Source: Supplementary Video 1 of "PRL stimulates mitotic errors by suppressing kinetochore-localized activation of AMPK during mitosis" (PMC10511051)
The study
The authors use MDCK cells (a dog kidney epithelial line) that make the phosphatase PRL3, tagged with GFP, when doxycycline is added. Earlier work by the group found that PRL3 changes how cells respond to the pH of the medium; here they follow cell behaviour and division at fixed pH.

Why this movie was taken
It is one of a pair of time-lapse movies comparing control and PRL3-expressing cells in medium fixed at pH 8.0 with doxycycline. This one is most likely the control without PRL3 expression; the paper does not label it outright, and the exact control line is not stated. Left panel: phase contrast. Right panel: Hoechst, a live DNA stain (blue), showing nuclei and chromosomes of the same field. GFP is not shown. Images were taken every 20 min for 24 h on a widefield microscope; the printed clock runs from 20 to 1440 min, apparently counted from the start of doxycycline and pH 8.0. Each time point seems to be held for several movie frames. No scale bar.

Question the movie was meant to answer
How do these cells behave over 24 h at pH 8.0, in particular when they enter and go through division, and what becomes of them?

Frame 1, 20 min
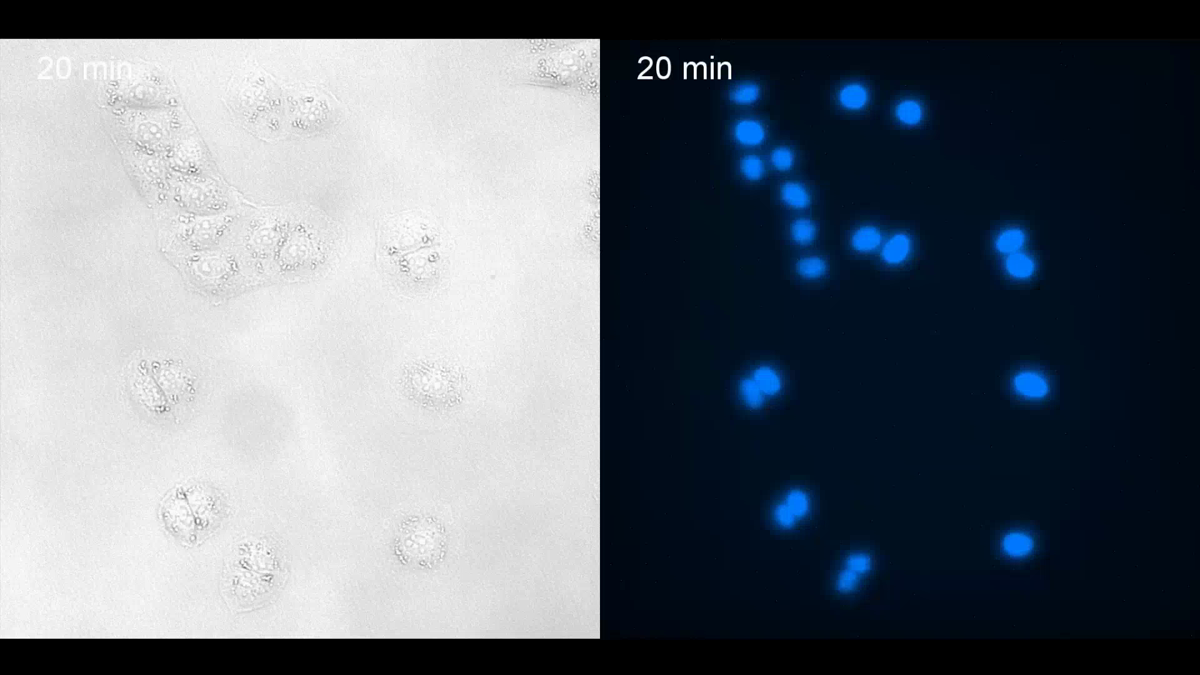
These MDCK cells, a dog kidney epithelial line, have been plated sparsely, so they sit as one spread-out colony, several two-cell islands and a few singles. MDCK cells normally grow as cohesive islands: E-cadherin junctions hold neighbours together, daughters tend to stay attached after division, and repeated division fills the space to make a sheet. In mitosis a cell rounds up, condenses its chromosomes, aligns them on a plate and separates them, which Hoechst should reveal, although with images 20 min apart the brief anaphase may be missed.

The experiment holds the medium at pH 8.0, above the usual 7.4 or so, and asks whether cells can still enter and finish division. This is probably the control without PRL3, so it should show what alkaline medium alone does.

At 20 min the roughly twenty cells look alive and in interphase. Their nuclei are smooth, evenly stained ovals, with no metaphase plates or fragmented DNA. Colony cells are flattened with thin margins, while many pairs are compact, pressed along a straight shared border, and are probably sisters from earlier divisions. Refractile granules, perhaps vesicles or lipid droplets, cluster around nuclei and along those borders; whether they reflect the pH cannot be told from one frame.

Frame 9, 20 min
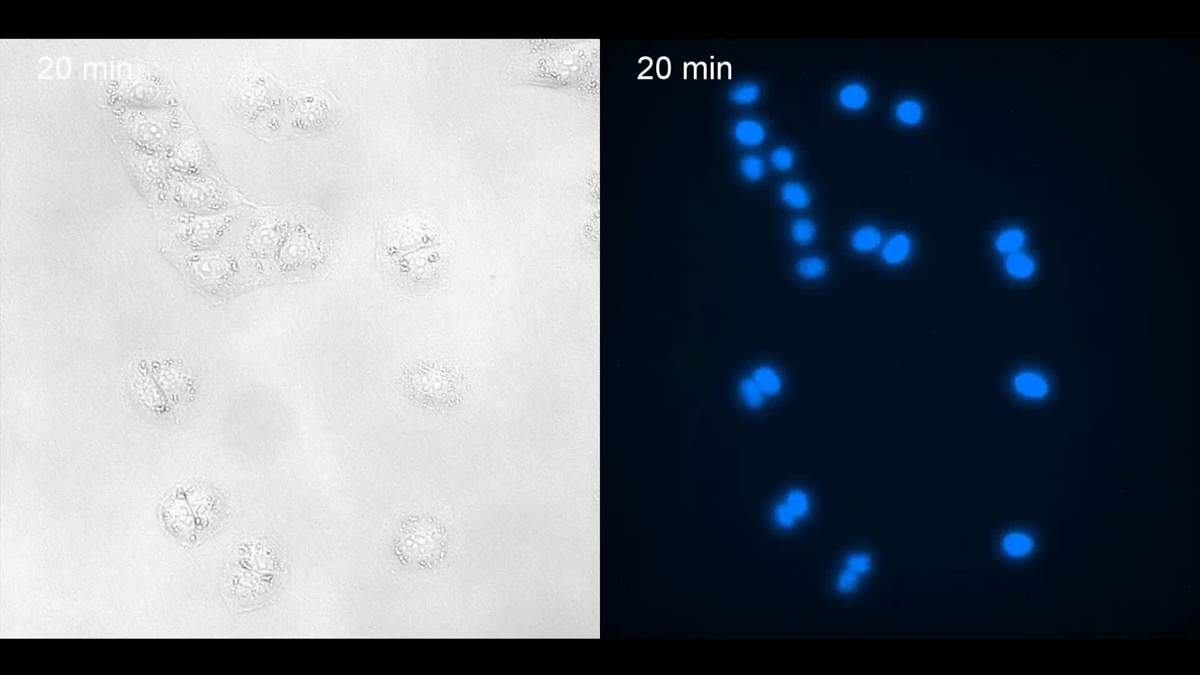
The cells have had no time to do anything here: the clock still reads 20 min and the same time point is simply being held, so the identical nuclei and cell outlines are not evidence that the cells are quiescent or that pH 8.0 has stalled them. The starting state therefore stands, with every Hoechst-stained nucleus in view still a smooth interphase oval and no cell rounded for mitosis. With only about twenty cells, finding none in mitosis at a single time point would not be surprising even in a healthy culture, because mitosis probably takes about an hour of a cycle lasting most of a day. Whether alkaline medium delays entry into division can only be judged from the time points that follow.

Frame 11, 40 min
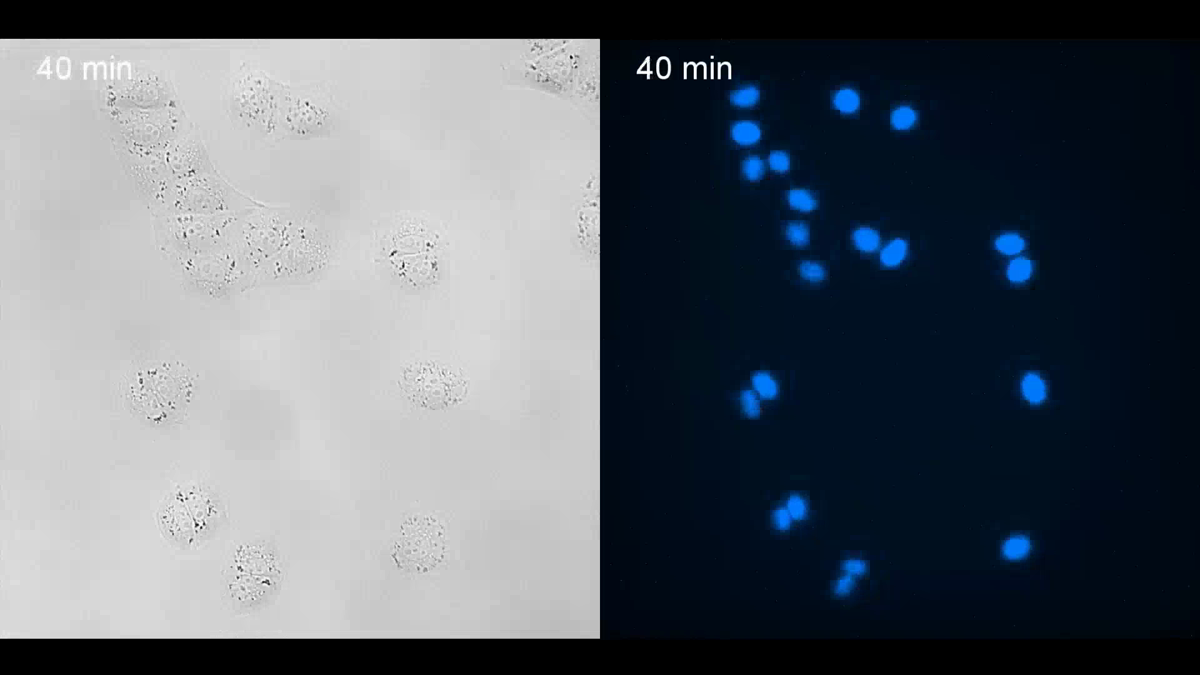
The cells are still in interphase but are active inside: nuclei turn and shift within cells that mostly stay put. The lone cell at mid-height shows this best, its oval nucleus swinging from nearly crosswise to nearly upright while the cell body barely moves. In the two-cell island beside the colony the nuclei also reorient, while the distance between them hardly changes and the cells remain joined along their border. Nuclear rotation is common in cultured cells, and is generally driven by dynein and actomyosin forces acting through the nuclear envelope; that is probably the cause here, though this movie cannot show the motors.

About twenty-one nuclei are present at both times, none with condensed chromosomes, so no cell has entered or finished division. The granules now look dark and several cell borders faint, but this probably reflects a focus change, not junction loss or a response to pH 8.0.

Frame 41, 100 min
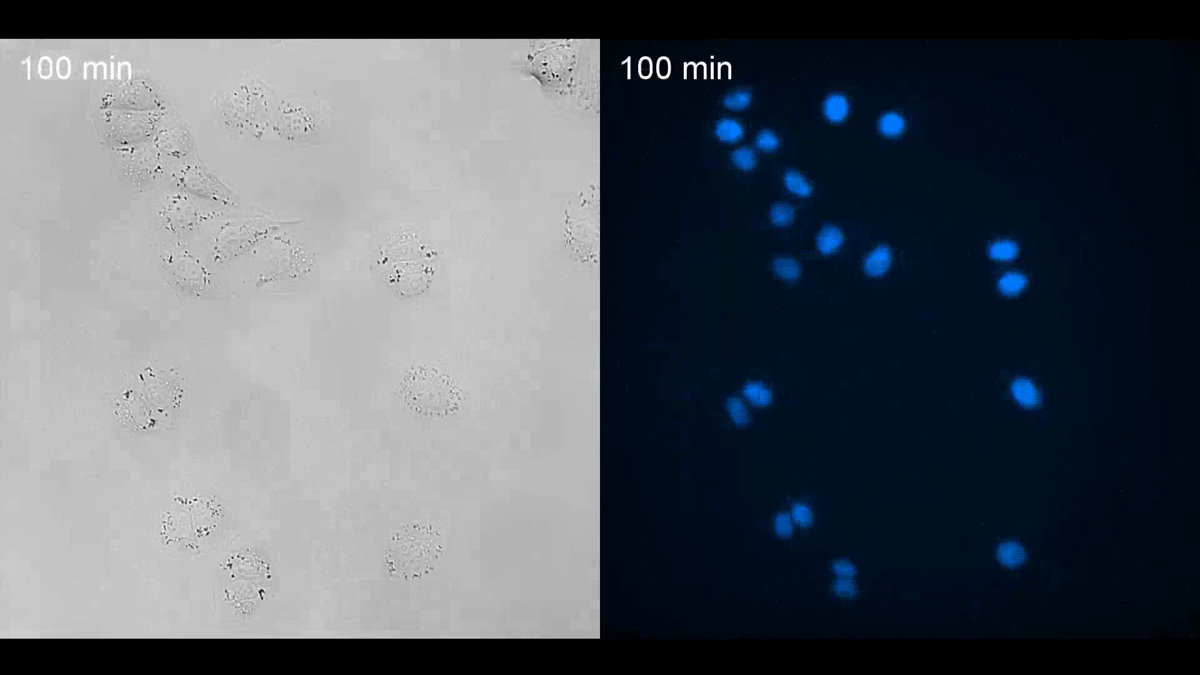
The colony is now reshaping itself by cell movement, while no cell has entered mitosis. At its upper end, four cells gather into a tighter cluster, their nuclei drawing together. Where the colony bends, the smooth concave edge gives way to a notch by 80 min: one cell there narrows into a spindle, and the cell below ends in a thin process. The two nuclei in the side arm move apart and inward, toward the rest of the colony. Actomyosin tension at junctions and uneven grip on the substrate probably pull the cells into these shapes; the cells still appear linked, so this is not yet scattering.

The lone cell's nucleus tilts one way and then back, so it rocks rather than rotating steadily. All twenty-one nuclei persist without condensed chromosomes. Hoechst dims in most of them together, which more likely reflects bleaching or focus than DNA loss. Eighty minutes is still too short to infer a pH 8.0 block.

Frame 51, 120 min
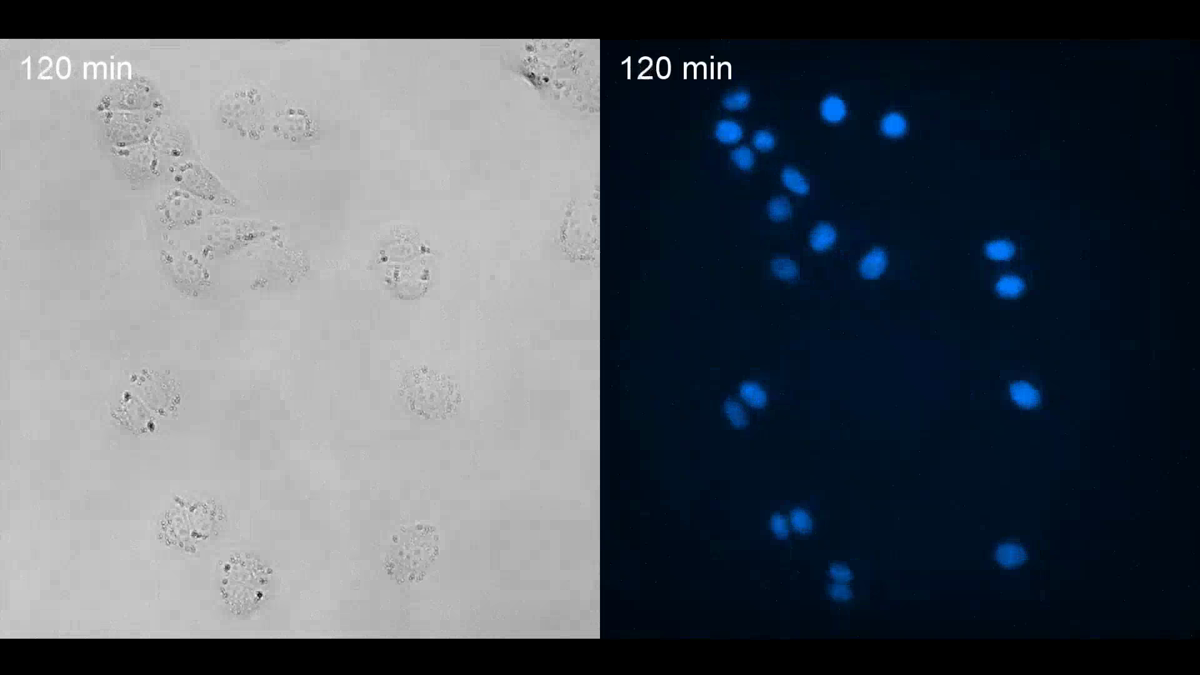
The cells remain in interphase and make only small adjustments over these 20 minutes. The thin process at the colony's bend now reaches less far, while the nucleus of the cell bearing it moves back toward the colony and slightly away from its outer neighbour's. Probably a weakly anchored protrusion has let go and actomyosin is reeling it in, although the change of focus may hide its finest tip. The colony cells still adjoin, so this looks like local probing and retraction, not scattering.

In the two-cell island nearest the colony's outer end and in the one near its upper end, the paired nuclei edge apart, yet each pair stays together. The lone cell's nucleus tilts back toward crosswise, continuing its rocking.

All twenty-one nuclei are still smooth ovals with no condensed chromosomes or fragmentation. After 100 minutes of imaging, pH 8.0 has neither killed these cells nor visibly stopped their movement; whether it delays mitosis remains open.

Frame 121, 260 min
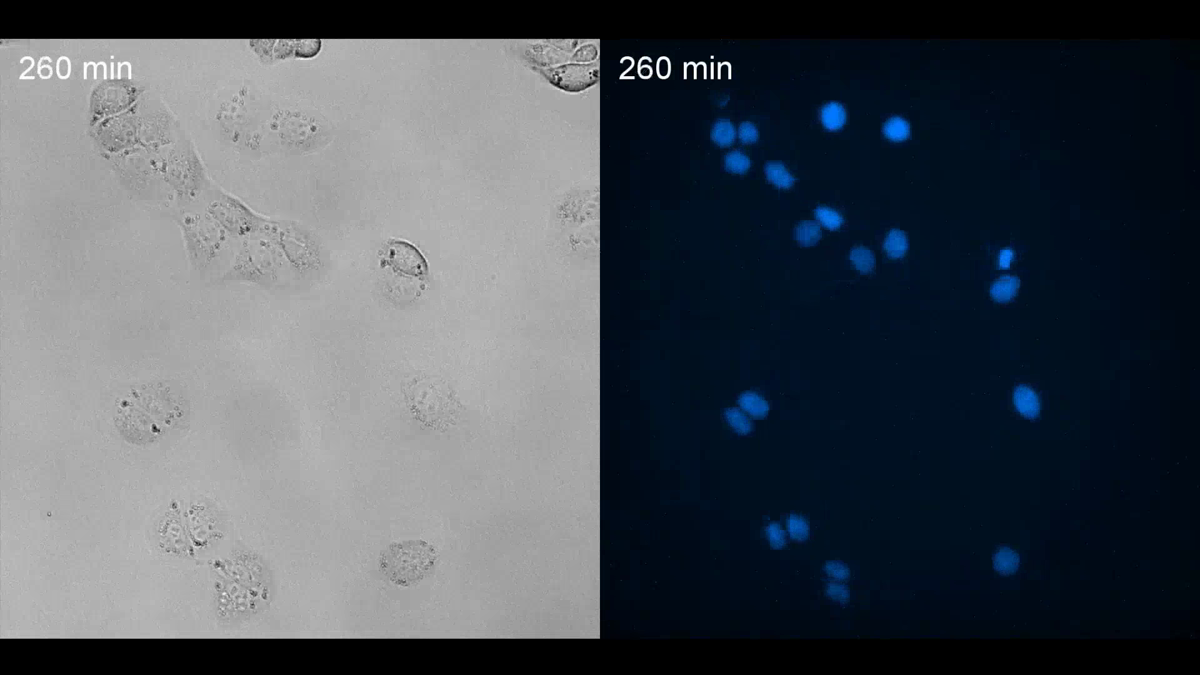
The first of these cells has entered mitosis: the upper cell of the two-cell island nearest the colony's outer end. Its nucleus was still a smooth oval at 220 min, but by 260 min its chromosomes form a short, dense bar and the cell has rounded up against its flatter neighbour. This looks like a metaphase plate seen edge-on, with cortical actomyosin and osmotic pressure probably driving the rounding. The bar stands across the shared border, so the spindle probably lies along it. pH 8.0 therefore permits entry and chromosome alignment, at least here, though this cell may already have been in G2; anaphase remains to be seen.

Meanwhile the colony consolidates: the lower side-arm cell slides outward to sit beside its neighbour, and the spindly cell and notch give way to broad, smooth-edged contact, consistent with cohesion, not scattering. The cell at the colony's tip becomes rounder and refractile as its nucleus fades, probably because it thickens and lifts its nucleus out of focus.

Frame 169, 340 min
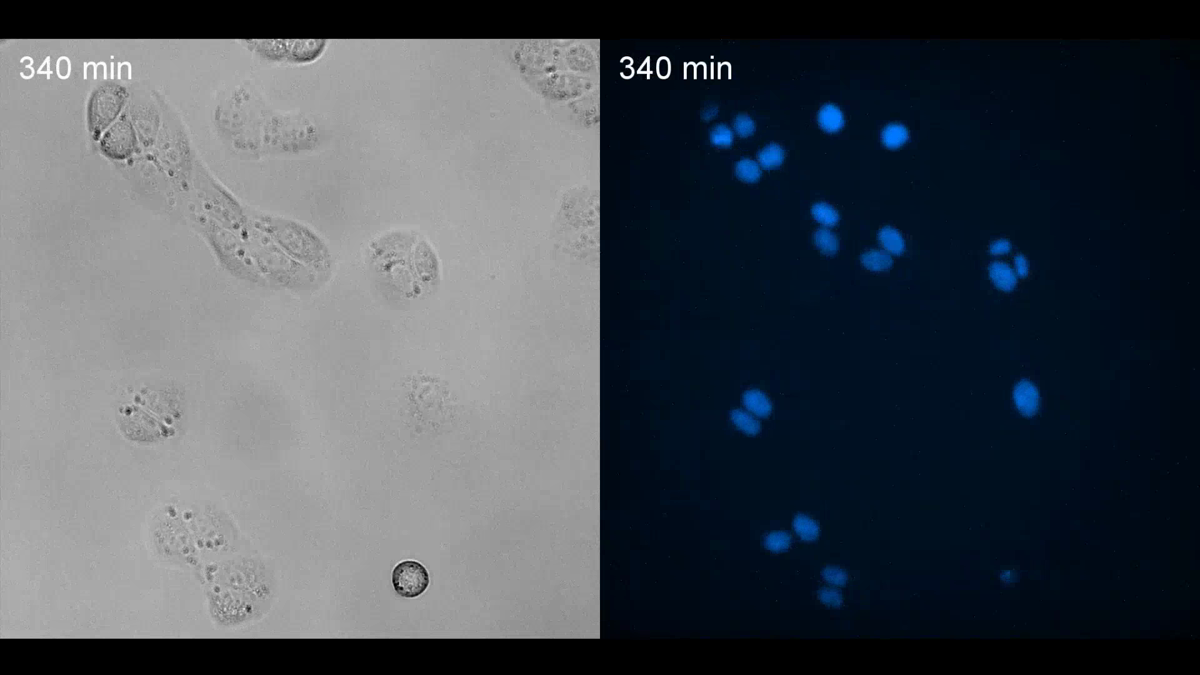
The first dividing cell completes mitosis, so pH 8.0 has blocked neither anaphase nor mitotic exit in this cell. By 280 min its metaphase plate has become two compact chromatin masses in two separate-looking daughters, and anaphase itself falls between images. The masses lie roughly along the old border, as the plate predicted. From 300 min they loosen and enlarge, probably as cohesin and condensin activity changes and nuclear envelopes re-form. The daughters flatten against their neighbour, leaving a cohesive three-cell island.

Between 320 and 340 min, the lowest single cell loses its spread shape and becomes a refractile sphere, its Hoechst signal shrinking to a faint spot. It may be entering mitosis with its chromosomes lifted out of focus, or it may be dying; its later fate should decide.

At the colony tip, a second cell rounds beside the first, and its nucleus turns brighter and uneven, possibly early chromosome condensation. The rest of the colony tightens into a smoother cord.

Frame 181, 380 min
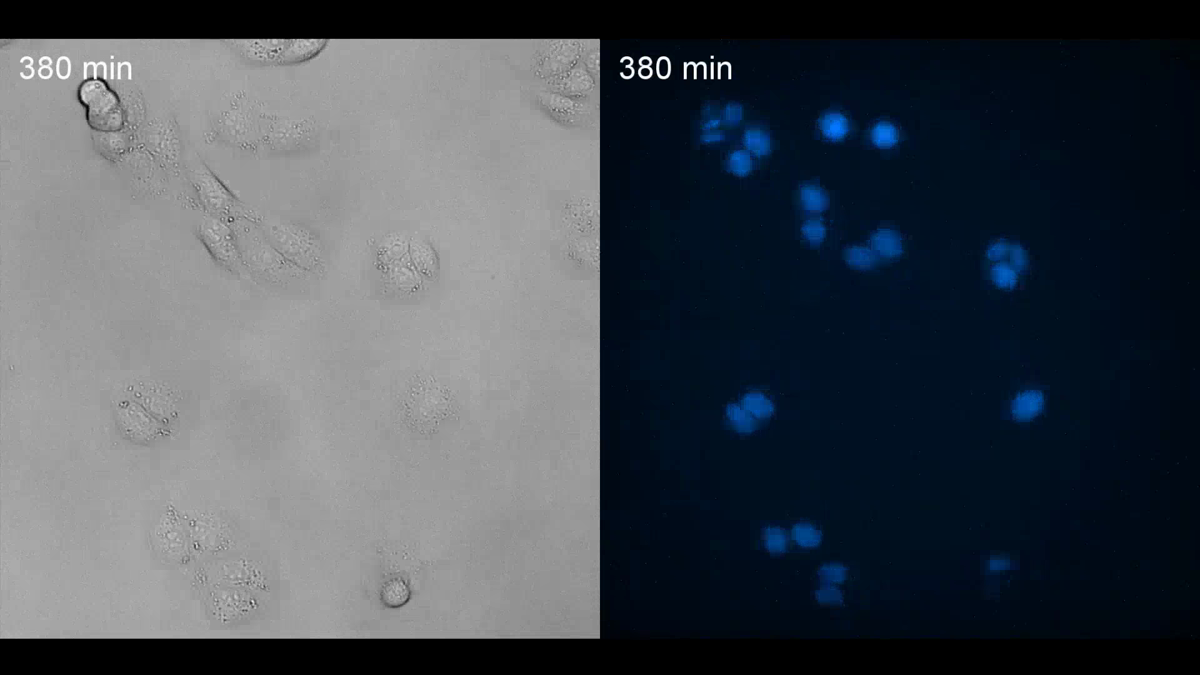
The lowest single cell was dividing, not dying: by 360 min its sphere has become two touching refractile daughters, so anaphase and most of furrowing took under 20 minutes. By 380 min the upper daughter has apparently begun to flatten, its compact chromatin faintly visible again, while its sister stays round. The weak Hoechst spot at 340 min therefore probably reflected chromosomes lifted out of focus. Re-spreading probably follows as cortical tension falls and substrate adhesions rebuild after CDK1 inactivation.

At the colony tip, both rounded neighbours now seem to be in mitosis. The second shows a dense bar at 360 min, a metaphase plate confirming the suspected condensation, and the first holds a smaller, dimmer bar. Their near-synchrony suggests they are sisters. At 380 min parallel bars suggest anaphase in the second cell, but defocus blurs or doubles many nuclei, so segregation needs a later image.

pH 8.0 has now allowed two cells to divide. The colony's fainter borders at 380 min probably reflect focus, not lost junctions.

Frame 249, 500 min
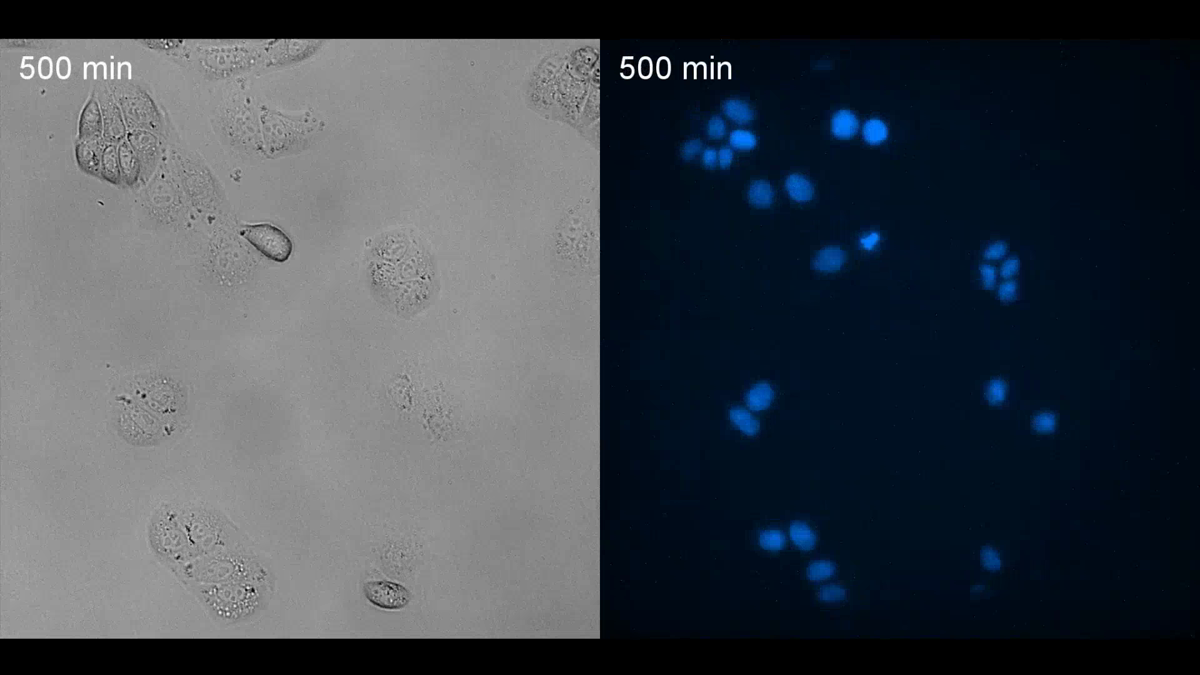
Division is now the colony's dominant activity at pH 8.0. The mid-height single cell goes from flat interphase at 380 min to a sphere at 400 and two daughters at 420, so mitosis takes no more than about 40 min. By 440 min both have re-spread and their nuclei move apart, whether by active crawling or only by spreading.

In the three-cell island, the undivided neighbour shows a metaphase plate at 420 min and two chromatin masses at 440, making a compact four-cell island. At the colony tip, phase contrast shows four narrow cells fitted together along the outer edge, so both mitotic cells there finished and their daughters stayed attached; Hoechst shows six nuclei in the tip, one fewer than expected, probably because one daughter's is out of focus. Six divisions are thus complete.

At 500 min the outer side-arm cell has rounded into a teardrop still tethered to the colony, its chromatin newly dense and irregular, probably prometaphase or metaphase rather than pyknosis.

One daughter of the lowest cell remains refractile, with very faint Hoechst, over two hours after division; delayed adhesion or damage could explain this, and its chromatin may simply be out of focus.

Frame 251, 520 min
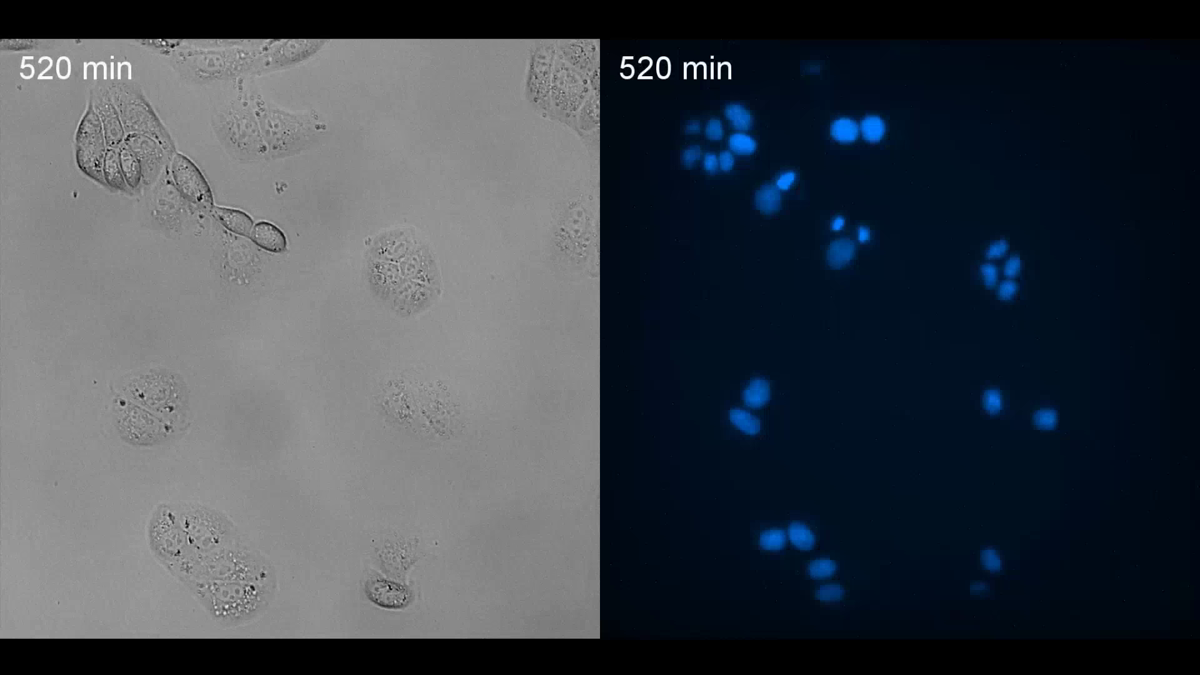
The side-arm cell finishes dividing at pH 8.0, the seventh completed division, so its irregular chromatin at 500 min was mitotic, not pyknotic. By 520 min it has become two daughters joined end to end, each with one compact chromatin mass. Anaphase and most of furrowing thus again took under 20 minutes. The masses separated along the teardrop's long axis, and the daughters still touch the colony.

Its neighbour farther up the colony enters mitosis in the same interval: a smooth oval nucleus at 500 min becomes a dense bar, and the flat cell contracts into a refractile ellipse. The bar lies across the cell's long axis, suggesting a metaphase plate with its spindle along that axis, probably guided by cell shape and remaining contacts.

The lowest cell's round daughter now shows slightly clearer Hoechst signal without fragmentation, which favours defocus over DNA loss. A faint seventh nucleus at the colony tip is probably also a focus effect, since no cell there had condensed chromosomes at 500 min.

